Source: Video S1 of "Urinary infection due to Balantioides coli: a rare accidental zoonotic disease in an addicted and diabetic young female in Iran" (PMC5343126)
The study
The authors describe one patient, a 35-year-old woman in Iran with diabetes, hypothyroidism and drug addiction, who was admitted as an emergency. Her fresh midstream urine, collected with sterile precautions, was sent for macroscopic and microscopic examination.

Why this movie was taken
It documents what was seen live in the urine sediment on a microscope slide. It is a light-microscope recording with no fluorescent marker; colour tints and the dark surround appear to come from the illumination and the edge of the round field of view. There is a single panel, and the field may shift or change brightness during filming. The paper names a merthiolate-iodine-formaldehyde concentration method for the samples, but does not say how this particular slide was prepared. Magnification, frame rate and duration are not given for the movie; there is no clock or scale bar. The file has 2234 frames, only about 441 of them distinct, so many are repeats.

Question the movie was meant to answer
What kinds of objects are present in the sediment, what are their size and shape relative to one another, and does any of them move, and if so how?

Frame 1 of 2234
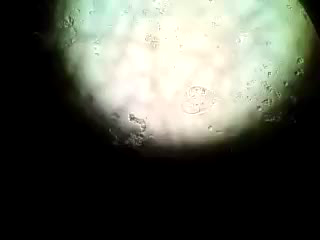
The system is fresh urine sediment, the mixed material that settles out of bladder urine: shed lining cells, blood cells, crystals, mucus and any microbes or parasites living in, or contaminating, the urinary tract. Urine in the bladder normally carries few cells. Diabetes can favour urinary infection by adding glucose and weakening neutrophil defence, so this patient's sediment could hold more than the usual debris. With no stain evident, contrast comes mostly from refraction at cell edges and granules.

The sediment is cellular and mixed. Many small, rounded, refractile bodies lie singly or in loose groups, probably leukocytes, red cells or yeast, and irregular granular clumps suggest aggregated cells or debris. One body stands apart: a broad oval with a thin, distinct margin and coarse internal granules or vacuoles, roughly six to eight times as wide as the small bodies. It could be a large protozoan, such as a ciliate trophozoite, but a shed squamous cell could reach similar size. I cannot make out cilia, a mouth groove or a nucleus.

A still image cannot show whether it is alive. The test is whether it moves independently of its neighbours, turning or steering under its own power, or simply drifts with the fluid.

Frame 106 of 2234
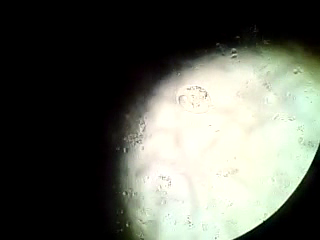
The large oval body is probably alive: it turns slowly on the spot, clockwise as viewed, by roughly 20 degrees. It keeps its position relative to the nearby cell clump, and the sediment neither drifts nor flows appreciably; only the lit area shifts. Inside, a clear, sharply edged compartment at first lies below a cap of dark granules, then moves round to the flank, while the granule cap shifts by about the same angle in the same sense.

Because compartment and granules keep their places relative to each other, the whole body is turning, rather than its cytoplasm streaming past a fixed compartment. Oblique light alters the rim's contrast but would not carry both structures round together. A shed squamous cell would not be expected to turn like this while its neighbours stay still, so that alternative weakens.

Fine, hair-like lines project from the narrower end in several views. They could be a group of cilia, but similar streaks beside debris can come from video compression, and no beat is resolved. The small bodies and clumps show no self-propulsion.

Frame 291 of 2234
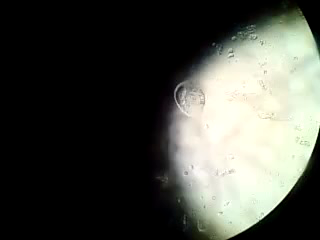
The large cell keeps turning clockwise as a whole, by about another 50 degrees, which is stronger evidence that it is alive. Its long axis swings from crosswise to more upright, and its narrower end now points downward. A clear, kidney-shaped compartment with a closed edge travels round to the opposite flank from the granule cap; the two keep the same relation to each other, so this is rotation of an intact cell in the plane of the slide rather than a change of shape or a churning of its contents. The view is lost to glare mid-interval and recovers before the end.

Hair-like lines fringe the narrower end again after it has swung to its new direction. A fringe that travels with one end of the cell suggests cilia there more than a chance video streak, though no beat is resolved.

The neighbouring clumps largely keep their places, so bulk flow is an unlikely cause. If the small bodies are blood cells, this cell is probably several tens of micrometres long, within the range of *Balantidium*, a ciliate known to infect humans; a free-living contaminant is also possible. It has not swum away.

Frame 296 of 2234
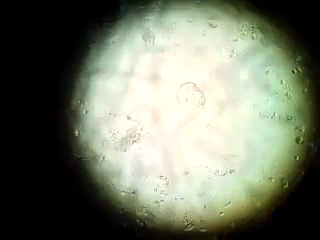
The large cell stays where it was, and no swimming or drift is evident: the fleck just beyond its lower margin and the string of small bodies farther below keep their positions relative to it. Its contents also keep the same layout, with the clear compartment on one flank and granules along the opposite one, so there is no measurable further turn; the interval is too short for turning as slow as before to show.

The light has swung from oblique to nearly direct, which turns the bright rim into a faint, incomplete line and washes out the interior. The dense granular mass that seemed to fill the cell just before was therefore largely shading. The turn itself does not rest on that view, because the compartment and granule cap had already moved round together under even light.

The wider lit field reveals more of the sediment: another granular clump, probably aggregated cells or debris, and many scattered small bodies, none clearly self-propelled. No second body of comparable size and structure is evident, so this cell looks uncommon here. Its identity stays open.

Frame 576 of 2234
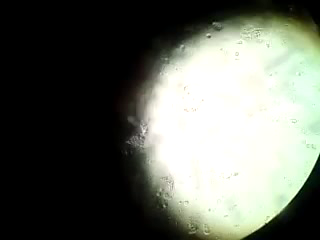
The large cell turns clockwise on the spot by nearly 90 degrees, then almost stops. Its clear compartment, sharply closed and kidney-shaped, travels with the long axis from the upper left flank to the top as the axis tilts to the right, while the granule cap on the opposite side moves round by the same angle. Most of the turn is over well before the end of the interval. The neighbouring clump keeps its place throughout, so neither flow nor a shifting slide explains it.

Outline, compartment and granules move as one, so a cell revolving inside a separate cyst wall is not needed to explain the turn. Turning without travelling would fit a ciliate whose beating cilia swing it round while it is confined or stuck. Fine lines now fringe the margin on the side to which the narrower end has turned, which fits a ciliated pole carried along with the body, though no beat is resolved. The compartment could be the bean-shaped macronucleus known in *Balantidium*, or a vacuole.

In the current frame, glare leaves only scattered granules where the cell lay, so its fading is not evidence of rupture or escape. The small bodies show no self-propulsion.

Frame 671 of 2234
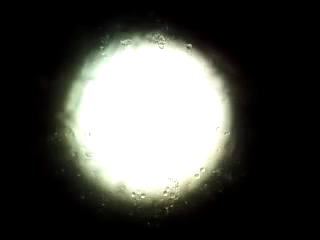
The large cell is intact and has almost stopped turning. As the glare eases, its complete margin reappears around a clear compartment at the upper side, with granules packed below. This is the layout it had before the glare, and it changes by less than about 10 degrees while it can be seen. The apparent rounding and spread of granules in some views come from edge contrast fading in bright light. The cell keeps the same distance and direction from the neighbouring clump, so it has neither travelled nor reorganised its contents. A ciliate can pause like this when its cilia beat weakly or it meets an obstacle; nothing here shows which.

The clump now resolves into tightly packed, similar-sized grains, which favours aggregated cells, perhaps leukocytes, red cells or yeast, over shapeless debris. It holds its arrangement, with no sign of self-propulsion.

By the end, the lit area has moved and overexposure hides the large cell, so its later behaviour cannot be judged.

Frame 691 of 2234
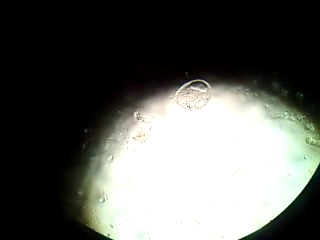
The large cell is intact, with no convincing turn or swimming over this interval. As the field moves and the glare recedes, what is probably the same cell returns beside the granular clumps. Once the view settles, it holds its distance from them, and its clear compartment stays at the upper end with granules packed below, so its reappearance reflects the shifted view rather than travel. It may have paused, or the sequence may be too short to show slow turning.

Its interior is clearer now: a smooth, nearly granule-free compartment lies against the margin, and a bright curved edge separates it from the granular cytoplasm. That favours a fluid-filled vacuole, or a gap between a cell and an enclosing wall. I would therefore downgrade the macronucleus idea, because the curved "inclusion" may be only this compartment's refractile border. Cilia remain unresolved.

The clumps and small bodies show no independent movement.

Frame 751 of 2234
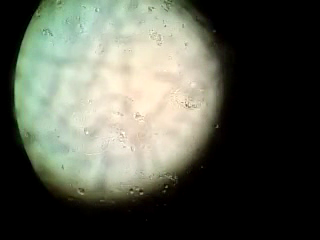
The large cell is intact and has paused, with no measurable turn and no rearrangement of its contents. Under more even light, the clear compartment stands out at one shoulder as a closed, smooth-edged body occupying roughly an eighth of the cell's profile, with granules packed at the opposite side. It holds that position and nearly the same size in every view in which its edge is sharp. It looks like a broader, vaguer cap only when focus or light blurs the edge. Its rounder shape here, the absence of granules inside it and its sharp refractile border favour a fluid-filled vacuole over a gap beneath a wall. Nothing yet shows it filling or emptying, so it cannot be called a contractile vacuole.

The cell keeps its place beside the granular clumps, so it is still not swimming. Its margin and compartment are lost in the current view, leaving mainly a band of granules, but the changed lighting and focus account for that without lysis. Faint fine lines lie at the pole where they were seen before; no beat is resolved. The small bodies and clumps show no self-propulsion.

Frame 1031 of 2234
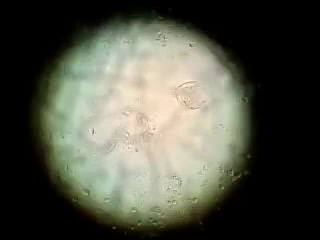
The large cell's clear compartment shrinks and disappears, which is probably a contractile vacuole emptying. The compartment first sits as a sharply closed, rounded body at one shoulder, roughly an eighth of the cell's profile and steady in size. At about frame 845 it starts to shrink; by frame 857 it is clearly smaller, at 861 only a small remnant lies against the margin, and from 865 it is gone. The margin beside it then runs as a flat, dark or doubled line, as if that side had given way.

A roll carrying the compartment out of focus is unlikely, because the granule band keeps its place and the cell turns by only about 10 degrees over the whole interval. A macronucleus would not vanish. Contractile vacuoles are known in *Balantidium* trophozoites from urine [PMC7254769]; they collect water that enters the cell and expel it. Discharge itself is not seen, and no refilling is evident by the current frame.

Fine lines remain at one pole, so cilia there are plausible, although no beat is resolved. The complete margin argues against lysis. The cell has not swum away, and the small bodies show no self-propulsion.

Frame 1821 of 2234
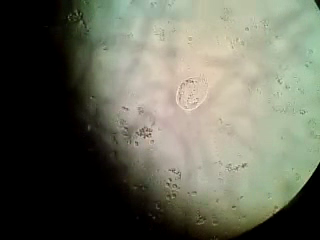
The large cell turns clockwise through about 125 degrees, slowly at first and then much faster. The crosswise oval changes little up to about frame 1500, then swings upright and leans over, with most of the turn in the last 300 frames. The dark granule cap moves with it, so this is the whole cell rotating, not its cytoplasm streaming. Between about frames 1100 and 1310 the lamp is off or glaring and the cell cannot be followed.

A fan of fine, hair-like lines rides on one pole: it points left, then up, then to the upper right as the cell turns, while the opposite pole stays smooth. Because the lines change direction with the body, a fixed video streak does not explain them, and they are probably cilia, perhaps those around the mouth end. No single beat is resolved.

The large clear compartment has not refilled. The cell wanders by about a quarter of its length and comes back, so it is loosely held rather than fixed, but it has not swum away. Its thin single margin, with the fringe projecting beyond it, argues against a thick-walled cyst. The clump resolves into discrete, similar-sized grains, perhaps yeast or blood cells, with no self-propulsion.

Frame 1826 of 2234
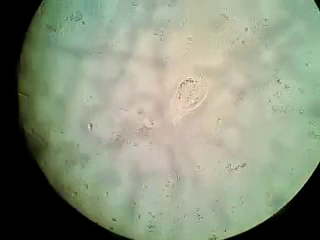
The large cell has not turned measurably or swum, but one end briefly looks drawn out into a pale, granule-free taper pointing toward the neighbouring clump. Its granules keep nearly the same arrangement, with a clear zone along the opposite flank, and the distant small bodies stay put. The taper appears in a single view; just before it, that end was smoothly rounded with a complete margin.

Flexible cytoplasm extending, or a strand of mucus, could look like this. However, the light swings from oblique to nearly direct within these few frames, so a false edge or a compression smear is more likely, and I cannot call this growth. The taper lies at the smooth pole, away from the fringe of fine lines, so it is not the narrower end seen earlier in the movie, which carried the fringe, and does not support it. No cilia are resolved at the taper.

The fringe itself stays at the other pole through the lighting change. The clump's grains lose their crispness together, as the lighting change would cause, so this is not dispersal.

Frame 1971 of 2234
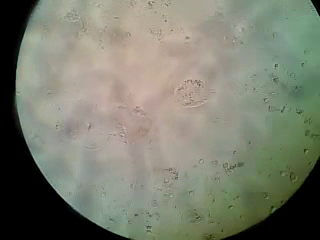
The large cell turns clockwise by about a further 45 degrees, from an upright, leaning oval to a crosswise one. Its dark granule cap swings from the flank to the upper side by the same angle, and the rounder outlines between come from the changing light and faint edges. The clump below it keeps its position, so flow or slide movement does not explain the turn.

The pale taper is gone at once and does not return, so it is not evidence of a stable cell end or anchoring strand.

Fine, hair-like lines project from one pole throughout and spread like a fan in the sharper views. They swing with the cell from the upper right to the right, while the rest of the margin stays smooth. Structures that keep their place on the turning cell belong to it, so they are probably cilia, whose beating would drive the turning. In *Balantidium* described from urine, cilia cover the body and those lining the mouth appear longest [PMC10350665], so this pole could be the mouth end. Compression may draw the lines as straight streaks, and no beat is resolved. The small bodies show no self-propulsion.

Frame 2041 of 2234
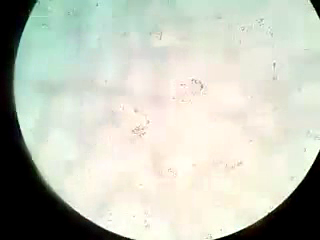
The large cell turns slowly clockwise, by about 20 degrees, without travelling. Its dark granule cap stays along the upper side and edges round with the body. The rounder, tilted and broader outlines come mainly from light that swings widely between views and hides different parts of the margin. The cell holds its place beside the granular clump throughout, so drift cannot explain the turn.

In the sharpest views, a pale crescent separates the granular interior from the lower margin. Clear outer cytoplasm or a shallow vacuole would look like this. A space beneath a cyst wall is less likely, since the outline and granules turn together and fine lines still project beyond the margin at the leading pole when the light allows. Those lines fade as the light becomes direct, as other fine detail does, so their loss says nothing about cilia.

In the current view only an arc of granules survives the glare; the clump fades too, so this is not evidence of lysis. The small bodies show no self-propulsion.

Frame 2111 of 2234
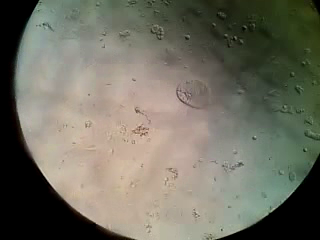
The large cell keeps turning slowly clockwise, by about 15 degrees. Its dark granule cap stays on the upper side and edges round with the body. The granules seem to gather now along the lower left flank, now above, because oblique light shades one side of the cell and brightens the other, so this apparent cycle is not a revolution. The cell keeps its place beside the granular clump, so it is neither swimming nor drifting.

Fine, roughly parallel lines fringe the lower right margin in most of the evenly lit views. They sit on the same pole, relative to the granule cap, as the earlier fringe, which supports cilia belonging to that pole. In the current oblique view, faint parallel striations cross the granule-poor side. In ciliates, cilia stand in such rows, but folds or a video artefact could look alike, and no beat is resolved.

The complete margin confirms that the earlier glare hid the cell rather than marking lysis. Oblique light shows the small bodies as discrete, rounded cells, single or clustered, with no evident self-propulsion.

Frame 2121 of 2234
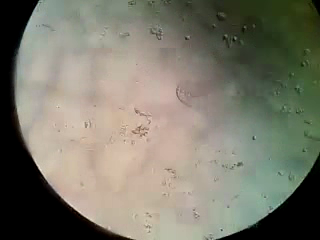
The large cell is still alive as far as I can judge, but it shows no convincing turn or swimming over these few frames. Its granules stay along the lower left flank, and its left margin keeps the same place relative to the granular clump. This could be a pause between turns, or an interval too short to reveal slow rolling.

When the light becomes strongly oblique, the upper and right margins stand out as a smooth arc around a granule-poor interior, with no fringe or rows resolved. The parallel striations I raised last time as possible ciliary rows therefore lose support, although the cell is very dim at that moment.

Only the left margin and nearby granules remain clear now. The missing right side is probably lost to lighting and video compression, so it does not show rupture. Small bodies near the clump likewise stand out and fade with the light, with no evident self-propulsion.

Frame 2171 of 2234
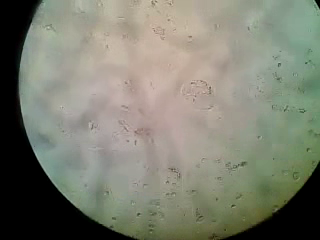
The large cell has nearly stopped, turning clockwise by no more than about 10 degrees over this interval. Its granules first show along the lower left flank and then arch over the upper and right parts, but this is mostly the returning light revealing the same granule cap, not a churning of the contents. The cell stays beside the granular clump, so it is not travelling.

The complete margin returns mid-interval, so the missing right side was hidden, not ruptured. A pale crescent lies between the granules and the lower right margin in several successive views, where the cell has carried few granules for some time. It could be granule-free outer cytoplasm or a shallow vacuole; it is never a closed, sharply edged compartment like the one that vanished earlier. The present gaps in the margin again look optical.

Fine lines project from that same pole in most views with even light and are lost in shade or glare. Their fixed place on the cell favours cilia, although no beat is resolved. The small cells hold their arrangement, with no evident self-propulsion.

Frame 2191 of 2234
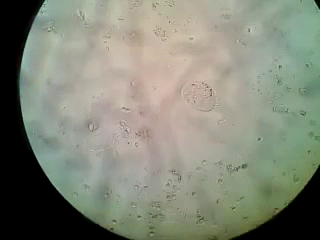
The large cell is intact and shows no convincing turn or swimming over this short interval. Dark granules stay along its upper and right flank, and the pale crescent remains on the lower right, even as the light swings to strongly oblique and back. The interior now looks more fully granular, probably because granules hidden by glare have become visible. This could be another pause, or turning too slow to detect. The closed, smooth margin shows that the recent gaps were optical.

Fine, short lines project from the lower right margin through most of these views. They keep to the pole that has carried them as the cell turned, while the rest of the margin is smooth, so they are probably cilia. Similar short streaks beside debris show that compression shapes the lines, and no beat is resolved. Continued beating that no longer turns the cell would fit a cell that is held or weakened, but that is a guess. The crescent still fits clear outer cytoplasm or a shallow vacuole.

The small cells and clumps keep their arrangement, with no evident self-propulsion.

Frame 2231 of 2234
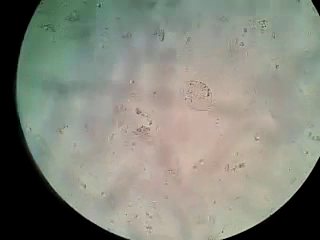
The large cell ends the movie intact and still in the same neighbourhood, with at most a few degrees of further clockwise turn. Its granules seem to show along different flanks as the light shifts, but in the evenly lit views the dark cap stays across the upper and right side above a clearer lower zone, so shading explains most of the change. With this, the cell has turned a little more than once round since the start, always in the same sense.

Fine lines still project from the lower right pole in the last views. They have kept the same place relative to the granule cap through the whole turn, which a fixed optical or video streak could not do, so cilia at one pole are the best explanation, although no beat is resolved. A ciliated, granular cell of this relative size that turns on the spot is probably a *Balantidium*-like trophozoite, but a free-living ciliate is not excluded.

An arc of grains beside the cell emerges in place as illumination and probably focus change, so it has not moved in. The small cells show no self-propulsion.

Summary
Urine sediment gathers cells and particles shed into, living in or contaminating the urinary tract. Here many small, rounded cells, probably leukocytes, red cells or yeast, lie singly or in clumps around one large, granular oval cell (frame 1). That cell is very probably a living ciliate. It turns clockwise as viewed by about 390 degrees in all, with its granule cap, outline and a fringe of fine lines at one pole moving as one. It turns about 160 degrees by frame 475, only about 40 more by frame 1500, fastest at about frames 1700–1850, and slows toward the end.

A clear, sharply edged compartment, roughly an eighth of the cell's profile, is carried round with the cell. At about frames 845–865 it shrinks and disappears while the cell hardly turns, probably a contractile vacuole emptying; refilling is not seen. Glare hides the cell at times, as at frame 576, but its complete margin returns, so there is no evidence of lysis.

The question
The movie largely answers this. It shows small, rounded cells, granular clumps of similar-sized grains, and one oval cell roughly six to eight times as wide as the small cells, with a thin margin and granular interior (clearest at frames 237, 841 and 1917). Without a scale bar, only relative size is secure.

The large cell moves by slow rotation in the plane of the slide. It also wanders by about 0.6 of its length by frame 1500 and partly back, but does not swim away; the small cells show no self-propulsion. A fringe of probable cilia, rotation and a probable contractile vacuole make a *Balantidium*-like trophozoite likely. No ciliary beat, mouth or certain macronucleus is resolved, so a free-living contaminant is not excluded.

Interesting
1. The large cell turns without swimming off, although *Balantidium* trophozoites in other urine samples swam rapidly [PMC10350665]. It could be held by mucus or the coverslip, or be weakened outside its host. I am confident of the turning and unsure why it does not travel. High-speed phase contrast in a deeper chamber, with steady light and focus, would show the beat and whether it swims when freed.

2. The clear compartment vanishes within about 20 file frames, and none as distinct returns. A contractile vacuole is likeliest; a macronucleus would not vanish. I am confident it shrinks and disappears, moderately confident of its identity. Longer recording in media of different osmolarity would show whether it refills and at what rate.

3. Fine lines stay on one pole through more than a full turn (for example frames 29, 237, 1785, 1917 and 2225). They are probably cilia, perhaps around the mouth. I am fairly confident they belong to the cell, less sure of individual lines, which compression distorts. Silver staining would show ciliary rows and mouth, and sequencing would separate *Balantidium* from a contaminant.

